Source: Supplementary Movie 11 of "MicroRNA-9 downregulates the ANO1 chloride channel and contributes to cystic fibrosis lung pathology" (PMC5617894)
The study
The authors test an oligonucleotide, ANO1 TSB (target site blocker), designed to bind the 3'UTR of ANO1 mRNA and keep microRNA-9 off it. They use human airway cells and CF mice (males homozygous for the F508del CFTR mutation), dosed through the nose once a week for two weeks at 10 mg/kg and killed seven days after the last dose.

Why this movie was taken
It is the ANO1 TSB-treated, ex vivo half of a pair; Movie 10 shows a trachea from a mouse given control TSB. The trachea was explanted, held by needles in an agarose-coated dish and covered with PBS. Phenol red, a visible red dye, serves as a tracer for transport along the trachea; there is no fluorescent marker. The movie description says the dye was placed in front of the caudal end, whereas the methods say the laryngeal part, so the end is uncertain. Single colour view; no clock or scale bar, and frame interval and playback speed are not stated.

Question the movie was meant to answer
Does the dye move in or along the explanted trachea, and if so in which direction and how fast?

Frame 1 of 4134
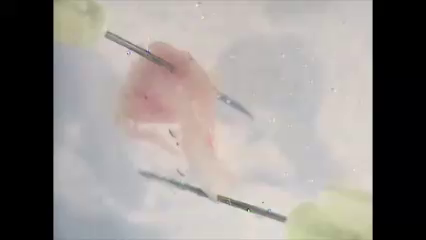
This is a trachea from a CF mouse treated with ANO1 TSB, cut off from breathing, blood flow and nerves. Its lumen is lined by ciliated and secretory cells. In a living airway, coordinated cilia sweep fluid and mucus toward the larynx, and this depends on hydration: epithelial cells secrete chloride, and sodium and water follow. F508del CFTR misfolds and rarely reaches the apical membrane, so that route is severely impaired. ANO1, a calcium-activated chloride channel, offers another; by shielding its mRNA from microRNA-9, the TSB is meant to raise ANO1 protein and so restore secretion. Phenol red will test the last step, transport, without reporting channel activity or ciliary beat directly. Because PBS covers the explant, diffusion and bath currents could also carry dye.

The tissue is at rest between two needles. The bulky, pink mass at one end is probably the larynx with attached muscle, and the paler tube leading to the other needle is probably the trachea, narrowing to its caudal end. I see no distinct dye bolus; the diffuse pink of the bulky end and the small red streak on the tube's side could be muscle, blood or a vessel. This frame is therefore the baseline, and transport cannot yet be judged.

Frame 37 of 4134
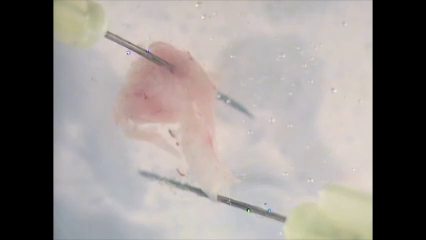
The trachea is still at rest, and its mucociliary transport has not yet been tested. I see no dye bolus at either end and no pink front advancing along the tube. The red streak on the tracheal wall and the deeper pink of the presumed larynx stay in place, which favours blood, a vessel or muscle over dye carried by cilia. Cilia may well be beating, since the epithelium can keep beating for hours after explant in other preparations, but single cilia are far too small to see here and nothing visible is being moved by them.

The tube also keeps its shape and width, so there is no sign of the airway smooth muscle contracting. By the end, faint shading has deepened in the bath beside the presumed caudal end, and a pale, pointed edge of cut wall or connective tissue there suddenly looks sharp. Both are probably a shadow or surface disturbance from something approaching, perhaps for dye delivery, and not a tissue response. The earlier, general sharpening of the tissue reflects video compression settling.

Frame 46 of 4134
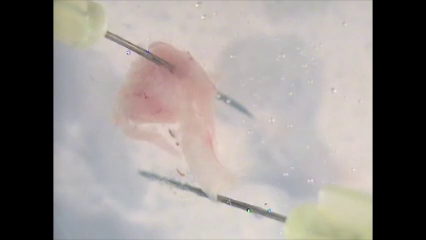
The trachea is still at rest, and its transport remains untested: no phenol red has reached either end, and no dye front is moving along the tube. The shading beside the presumed caudal end changes from a curved band to a broader patch farther from the tissue within a few frames, and it lacks the red tint expected of phenol red in PBS near neutral pH. It is therefore most likely a shadow or ripple from handling above the dish, which supports the earlier reading that this is not a tissue response.

The specks around the trachea hold their positions, so I see no sign of a strong bath current, although bubbles stuck to the agarose would not report one. The caudal flank looks slightly smoother as the shading leaves it, but the tube's width and the red streak on its wall are unchanged, which argues against smooth muscle contraction. Any ciliary beating remains invisible until a tracer is added.

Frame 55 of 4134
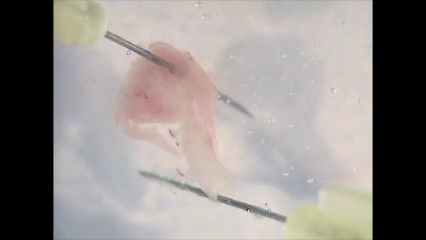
The trachea has not visibly changed, and its mucociliary transport is still untested: no phenol red has reached either end, and no coloured front moves along the tube. Tube width, the red streak on the wall and the pink of the presumed larynx all hold steady, so neither smooth muscle contraction nor tissue drift is visible.

The shading in the bath beyond the presumed caudal end briefly gathers into a darker band, then returns almost to its earlier pattern. Dye released into PBS would spread and dilute rather than go back to where it was, so this reversal strengthens the reading of a shadow or surface ripple. It also means that the shading's earlier shift away from the tissue should not be read as directional flow. Whether the cilia are beating, and whether ANO1 TSB has improved airway hydration, cannot be judged from this interval.

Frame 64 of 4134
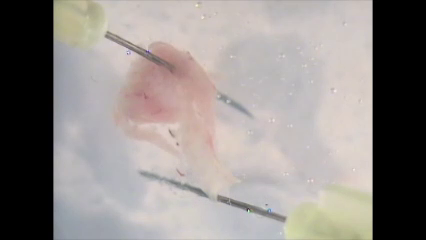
The trachea's transport is still untested: no phenol red has reached either end, and no coloured front moves along the tube. What has changed is the presumed caudal end, where the side of the tube again shows the pale, pointed edge that appeared briefly when the shading first came and then blurred. This is probably a loose flap of cut airway wall or attached connective tissue, made visible by the changing light; a nudge from fluid is less likely, because the edge returns in the same shape and place. Active smooth muscle contraction is also unlikely, since the tube farther up keeps its width and the red streak stays in place.

The broad shading out in the bath has faded, leaving a grey band that runs outward from the flap. Without a red tint it still fits a shadow or surface ripple better than dye, possibly from handling near this end. The earlier impression of a smoother caudal flank was probably also an effect of this shading, so it says nothing about the tissue.

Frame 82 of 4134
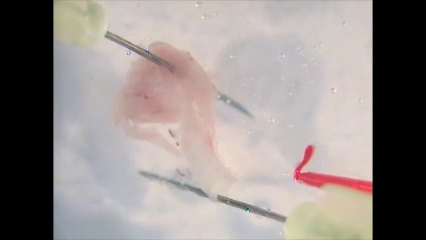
The trachea's transport is about to be tested but has not been yet: a pipette loaded with phenol red now approaches the presumed caudal end, and no dye has touched the tissue. This placement agrees with the movie description rather than the methods, if the bulky end is indeed the larynx. Laryngeal-directed ciliary flow would then carry dye up the tube toward the bulky end.

A red bead at the pipette mouth becomes an elongated, bent tail by the end. This could be dye escaping into the PBS, or the tip seen distorted through the liquid surface. Either way, pipette motion and ejection would dominate it, so its direction says nothing about cilia.

The tube and its red streak are unchanged. The pale pointed edge at the caudal end blurs, sharpens and blurs again, so its earlier appearance was probably a surface distortion revealing fixed tissue, not a flap being moved by fluid.

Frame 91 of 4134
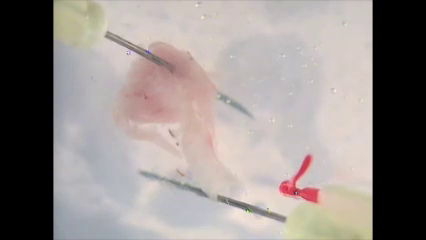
The trachea's transport remains untested: the pipette has moved closer to the presumed caudal end, but phenol red still has not reached the airway opening. The bent red tail does not travel with the pipette: its far tip stays almost where it was while the mouth advances by about half a tube width, so its base now sits behind the mouth. That makes it dye already released into the PBS and still touching the pipette, and a reflection would not stay behind. It stays sharp-edged and intense, as a dense, fresh strand in nearly still fluid would.

A faint grey, rounded patch appears over the caudal end, without a red tint. It is more likely a shadow or surface dimple from the approaching pipette than mucus or fluid leaving the lumen. The tube's width and the red streak on its wall hold steady, so the airway shows no visible smooth muscle contraction or displacement as the pipette nears.

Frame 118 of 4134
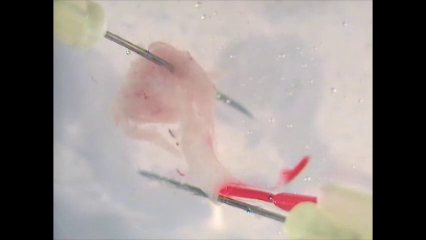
The trachea's caudal end now meets its tracer. The pipette advances until its mouth lies against the presumed airway opening, and by the end a pink haze spreads from it over the adjoining tissue. This haze could come from slow ejection, leakage or stirring by the tip. Whether it lies inside the lumen or only over the outer wall cannot be told, and the tube above it stays pale, so no ciliary transport is shown yet.

The dye strand released on the way in stays behind as the pipette moves on, separates from it and frays at its near end. Its far tip barely moves, so any bath current there is weak over this short interval, a useful control for judging later movement along the airway. The tube's width and the streak on its wall are unchanged, so contact causes no visible contraction.

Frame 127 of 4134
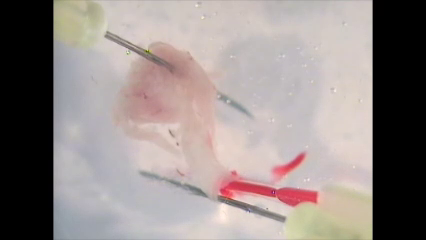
The trachea's caudal end now receives a concentrated dose of phenol red, but the airway has not visibly transported it. As the pipette lifts and backs off slightly, a dense red deposit remains at its mouth against the presumed opening, and a small clump appears on the adjoining flank. Both formed within a few frames beside the moving tip, so ejection and stirring explain them better than cilia do. The haze over the tissue edge could be on the outer wall or just inside the lumen; the tube above it stays pale, with no dye front heading toward the presumed larynx.

The free dye strand frays further and shifts, its near end more than its far tip, although it touches no epithelium. The PBS is therefore moving, probably because of the pipette, so my earlier reading of a weak current needs softening. The strand does not head for the airway opening, which gives no support for ciliary suction there.

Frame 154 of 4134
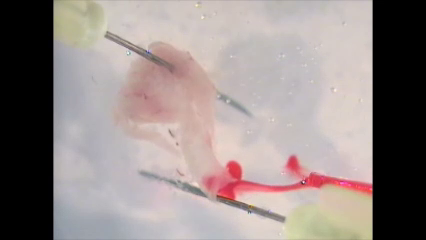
The trachea's caudal end has now probably taken phenol red into its lumen, but the pipette, more than cilia, seems to have put it there. During ejection a muted red patch with a rounded front appears a short way inside the tube's outline, while a dense bulb swells outside the flank. The patch looks veiled, as dye would behind the translucent wall, although dye beneath the tube is not excluded. Both grow within a few frames of ejection, and the bulb lies outside the epithelium, so injection pressure and backflow explain them best.

As the pipette withdraws, it draws out a dye strand still joined to the deposit and disturbs the free strand nearby. The patch neither washes back out nor clearly advances, and the tube above stays pale. Its front is therefore the starting line: steady movement toward the presumed larynx once the pipette's disturbance settles would be better evidence of ciliary transport. The tube shows no visible contraction.

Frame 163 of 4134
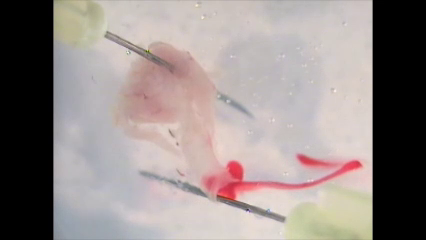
The trachea is now free of the pipette, so its own transport can begin to be judged, but none is visible yet. The veiled phenol red patch inside the caudal end keeps its rounded front in almost the same place, the tube above stays pale, and the outer bulb hardly changes. That stillness fits dye placed by ejection and left where the pressure stopped. Cilia may be beating too slowly or weakly to move it visibly in so few frames, or the dye may not yet be in contact with the ciliated surface.

The withdrawing pipette leaves its dye strand behind and pulls the separate clump into a tail pointing along its exit path, as expected from its wake. Both strands are clearly displaced over this interval, and only its last few frames are free of the tip, too few to say that the bath has settled. The strands can still serve as passive tracers: luminal dye that advances along the tube independently of their drift would favour flow within the airway over PBS currents.

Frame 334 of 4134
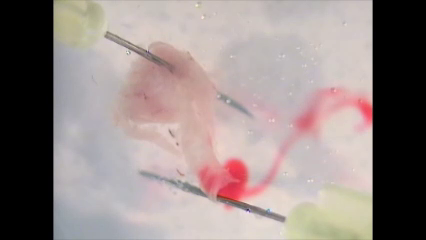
The trachea's luminal dye has begun to move up from the caudal end toward the presumed larynx. The veiled phenol red patch deepens, and its front gains about a third of the tube's width. The bulb outside the epithelium swells and blurs over the same period and merges with the deposit below, but its laryngeal edge rises by less than a tenth of a tube width. Plain spreading of dense dye in all directions therefore explains the luminal advance poorly. Flow inside the lumen is more likely, driven by cilia or by pressure left from ejection, and this interval cannot separate them. Most of the tube stays pale, and it shows no visible contraction.

The PBS is moving: the strands shift quickly at first, then keep drifting, arching toward the laryngeal side of the dish as they fade. A faint pink cloud also appears beside the tube and drifts out past the upper needle tip. This bath flow has a component in the direction expected of cilia, so flow of PBS through the open lumen is a further alternative; the bulb beside the opening is a closer control than the distant strands.

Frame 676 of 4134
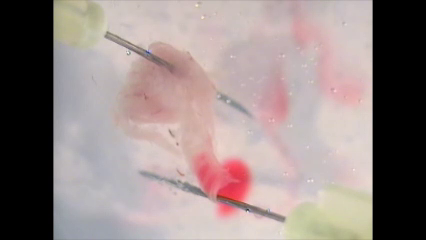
The trachea now carries phenol red farther inside its caudal end, modest evidence of net flow toward the presumed larynx. The dye front advances gradually by a little under half a tube width and stays within the tube's outline. Pale bands crossing it are probably cartilage rings in front of the dye, which would support a luminal position. The bulb outside barely rises on its laryngeal side and instead spreads outward and caudally, so simple spreading in all directions explains the luminal advance less well. Cilia are a candidate driver, but residual pressure or flow of PBS through the lumen could contribute, and ANO1's role cannot be read from this movie alone.

The front covers slightly more ground than in the previous interval but takes twice as many frames, so its pace has already dropped. The PBS strand arches much farther, stretches, fades and separates from the deposit, so bath flow persists and varies from place to place, and no single strand stands for the current at the opening.

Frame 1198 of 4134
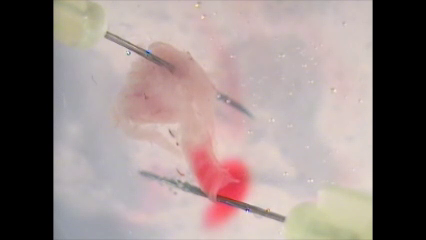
The trachea's luminal dye keeps creeping toward the presumed larynx, but more slowly. The phenol red front gains roughly a quarter of a tube width over a longer stretch of movie than the last, so its pace falls to about two fifths of what it was. The dye behind it becomes denser and more even and reaches closer to the wall, partly hiding the pale bands, so dye is still entering the lumen. A slowing front is expected of mixing or fading ejection pressure, and it weakens the case for steady ciliary propulsion. Cilia could still be mixing dye or moving it slowly, perhaps through viscous mucus, but neither can be seen here.

The dye outside is still a useful control: the bulb's laryngeal edge hardly moves, while the deposit beneath the needle stretches caudally, away from the larynx. Local bath flow therefore does not readily explain the luminal advance. Farther out, dye remnants drift toward the tube and fade, so the PBS is still moving. Most of the airway remains pale, without visible contraction.

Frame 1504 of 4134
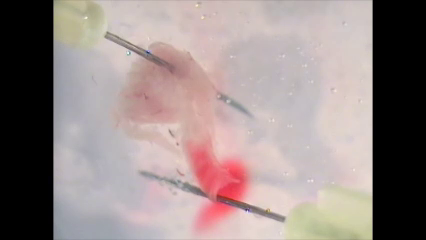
The trachea's luminal phenol red keeps inching toward the presumed larynx, and still more slowly. The leading edge gains only about a tenth of a tube width, and even allowing for the shorter interval its pace is little more than half that of the last one. The edge softens slightly and reaches nearer the walls, with a faint extension along the side facing the bulky tissue. Diffusion or gentle mixing would blur a front this way. Beating cilia could also do so, by moving dye near the epithelium differently from dye in mid-lumen, but that layer cannot be resolved here. Ciliary transport therefore remains possible rather than shown.

Outside, the bulb's laryngeal edge again stays almost fixed while the deposit beneath the needle stretches farther caudally, so local bath flow still does not readily explain the luminal creep. Most of the tube remains pale, without visible contraction.

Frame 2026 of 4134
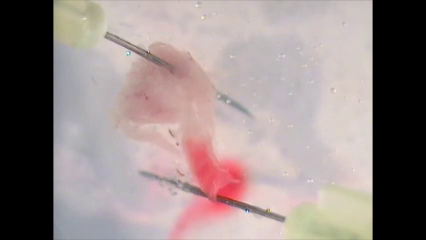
The trachea's luminal phenol red gains about another sixth of a tube width toward the presumed larynx along the middle of the lumen, so any net transport remains slow. The advance is uneven: along the side facing the bulky tissue the dye gains about a quarter of a tube width, catching up with and then leading the opposite side. Uneven flow along the ciliated wall, dense dye settling along the lower side of the lumen, or a difference in overlying tissue could each give this.

If the pipette's pace means filming was near real time, small-molecule diffusion would probably cover well under a tube width since dosing, whereas the front has moved a little more than one. The bulb outside, free to spread, has hardly shifted its laryngeal edge, which points the same way. Some bulk flow is then likely, from cilia, residual pressure or spreading of dense dye, and this view cannot separate them.

Outside, the deposit beneath the needle is drawn into a long, paling plume heading caudally, and the bulb fades without rising. The luminal column creeps the opposite way, so this local bath current is unlikely to be pulling it along. Most of the airway remains pale.

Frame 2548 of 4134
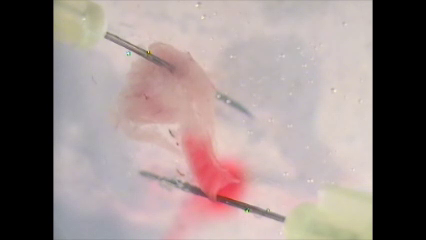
The trachea's luminal phenol red keeps creeping toward the presumed larynx, by about a tenth of a tube width, somewhat less than over the last interval of the same length. The front is now visibly slanted, with dye reaching farther along the side of the tube facing the bulky tissue. The dye behind it stays dense and even, with the pale bands of probable cartilage rings still crossing it, so the lumen neither empties caudally nor sends dye up the pale remainder of the tube.

Outside, the caudal plume pales and the bulb fades a little as the PBS dilutes them, while the tissue shelters the luminal column from that wash. Continued slowing is what fading ejection pressure or slow spreading would give, so it weakens the case for steady ciliary propulsion. It does not show that cilia are idle: in a fluid-filled tube whose far end is partly blocked, fluid swept up the walls could return through the lumen and mix dye with little net advance, though that is a guess.

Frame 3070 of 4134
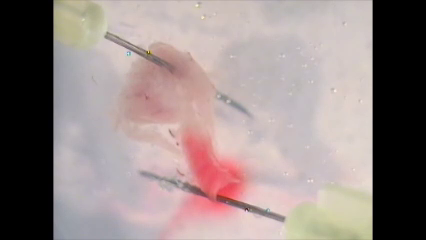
The trachea's luminal phenol red still creeps toward the presumed larynx, by a little under a tenth of a tube width. The gain is gradual, with no surge, and the denser part of the column moves as far as its pale fringe, so the column itself advances rather than merely blurring at its edge. Diffusion or gentle mixing could still cover so short a distance. Cilia may be stirring the lumen, but any net transport is very slow, and the laryngeal half of the tube stays pale.

Outside the epithelium, the bulb thins slightly and the caudal plume, paler still, keeps pointing away from the larynx, so the PBS is washing dye out there while the walls protect the luminal column. That column stays dense, so the lumen shows no obvious clearance or dilution, although dye outside the opening could keep resupplying it. Whether ANO1 TSB contributes to this slow advance needs the control trachea, and nothing here reports chloride secretion.

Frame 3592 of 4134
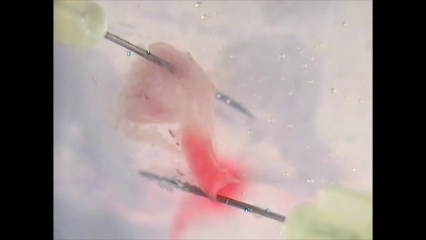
The trachea's luminal phenol red edges toward the presumed larynx by at most about a tenth of a tube width, the same slow creep as before. The front stays soft and the laryngeal half of the tube pale, while the pink of the bulky end does not deepen, so I see no dye arriving there. Diffusion or gentle mixing could account for so small a gain. Coordinated cilia with a clear path would be expected to do better, but PBS filling the lumen or a partly blocked far end could hold net flow down even if they beat.

Outside, the caudal plume gradually swings sideways and steepens, so the local bath current has changed direction. The luminal column shows no matching shift, which strengthens the reading that the airway wall shelters it and that this current does not drive the creep. The bulb beside the opening keeps thinning, yet the column stays dense, so the lumen is neither clearing nor visibly diluting.

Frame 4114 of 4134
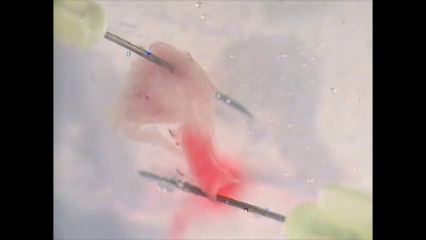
The trachea ends the movie with its luminal phenol red still inching toward the presumed larynx. The soft front gains less than a tenth of a tube width, close to what its blurred edge lets me judge, and no dye visibly reaches the bulky end. Outside, the bulb thins and the plume pales as PBS dilutes them, while the walls keep the luminal column dense.

Judging each small gain alone made diffusion look too sufficient. Together, the front has moved about one and a half tube widths from where ejection left it, on one steady heading that the shifting bath current did not follow. If filming was near real time, diffusion alone would probably fall short, so slow bulk flow is likely. Cilia are a good candidate, but the early, decaying pace also fits residual pressure or settling dense dye. Without a scale or clock, true speed is unknown, and any ANO1 TSB benefit rests on the control trachea.

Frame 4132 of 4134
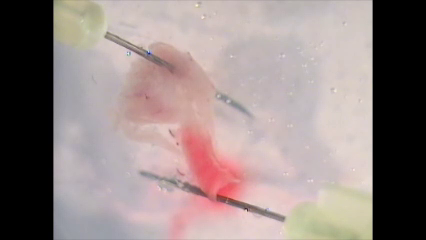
The trachea does not visibly change in these last few frames: the luminal phenol red keeps its soft front, the column stays dense, and the plume outside barely shifts. Slight changes in texture and pinkness over the presumed larynx amount to compression flicker, so they are not dye arriving or muscle contracting. With transport this slow, so short an interval is uninformative, and it neither supports nor weakens slow bulk flow by cilia.

One caution applies to my earlier notes: the front now lies close to where the bulky tissue joins the tube, and thicker wall or overlying muscle there could hide thin dye farther along. Part of the late slowing, and the absence of dye at the larynx, may therefore reflect concealment rather than failed transport. The movie shows net movement away from the caudal end, but not whether ciliary beating, or ANO1-driven hydration, powered it.

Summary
In a living airway, ion channels draw water onto the epithelium and coordinated cilia sweep fluid and mucus toward the larynx. F508del cripples the CFTR route for chloride. ANO1 TSB is meant to raise ANO1 as an alternative, but this movie tests only transport.

The explant rested without dye until a pipette came into view around frame 71. By frames 118–154, ejection had left phenol red apparently inside the presumed caudal end and in a bulb outside. With the pipette gone (frame 163), the luminal front crept toward the presumed larynx, advancing about one and a half tube widths in all. It slowed almost from the start: half the distance was covered by frame 676 and about four fifths by frame 2026. From about frame 2026 the front was slanted, running farther along the side facing the bulky tissue. Outside, stray dye first arched toward the laryngeal side and faded; the deposit then streamed caudally and later swung sideways, while the luminal column kept its heading. No smooth muscle contraction was visible, and no dye visibly reached the bulky end.

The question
The movie answers this partly. Dye moves along the explant, apparently within the lumen, from the presumed caudal end toward the presumed larynx; compare frames 163, 676, 2026 and 4132. It gains about 0.75, 0.5 and 0.3 tube widths between these frames. True speed cannot be measured without a clock or scale. Assuming a tube about 1.5 mm wide and 30 frames per second, I would guess roughly 65 µm/s at first, about 6 µm/s in the second half, and an average near 17 µm/s. In submerged, excised mouse tracheae, cilia carried particles at about 39–48 µm/s before stimulation (PMC2654158), so the early pace is plausible for cilia, but steady beating would not by itself predict the decline.

Plain diffusion is an unlikely sole cause, because the bulb outside moved its laryngeal edge by less than about 0.15 tube widths in the same time. Cilia are a good candidate, but residual pressure, settling dense dye or flow of PBS through the lumen could contribute. Whether ANO1 TSB improved transport requires comparison with Movie 10. In the in situ pair, dye entered and moved along the airway in both the control (Movie 8) and treated mouse (Movie 9), so directed movement alone does not show a drug effect.

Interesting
1. The luminal front becomes slanted, leading along the side facing the bulky tissue by about a quarter of a tube width at the end. Cilia-driven flow may be uneven around the wall, or dense dye may settle along one side; overlying tissue could also bias the view. Confidence is low. Track neutrally buoyant beads, rotate the explant, and repeat with cilia arrested.

2. The luminal column stays dense while the bulb outside thins to about a third of its peak, with no obvious leak through the wall. The airway wall probably shelters and contains it, although dye at the opening could resupply it. Confidence is moderate. Remove the outside dye, then measure luminal loss before and after opening tight junctions.

3. Phenol red also reports pH, and the luminal dye shows no obvious acid shift: its ratio of blue to green absorption stays nearly constant. Airway pH depends partly on bicarbonate, which ANO1 can conduct in other systems. PBS buffering, dye concentration and overlying tissue confound this, so confidence is very low. Use a ratiometric pH dye in weakly buffered fluid, with and without TSB and an ANO1 inhibitor.

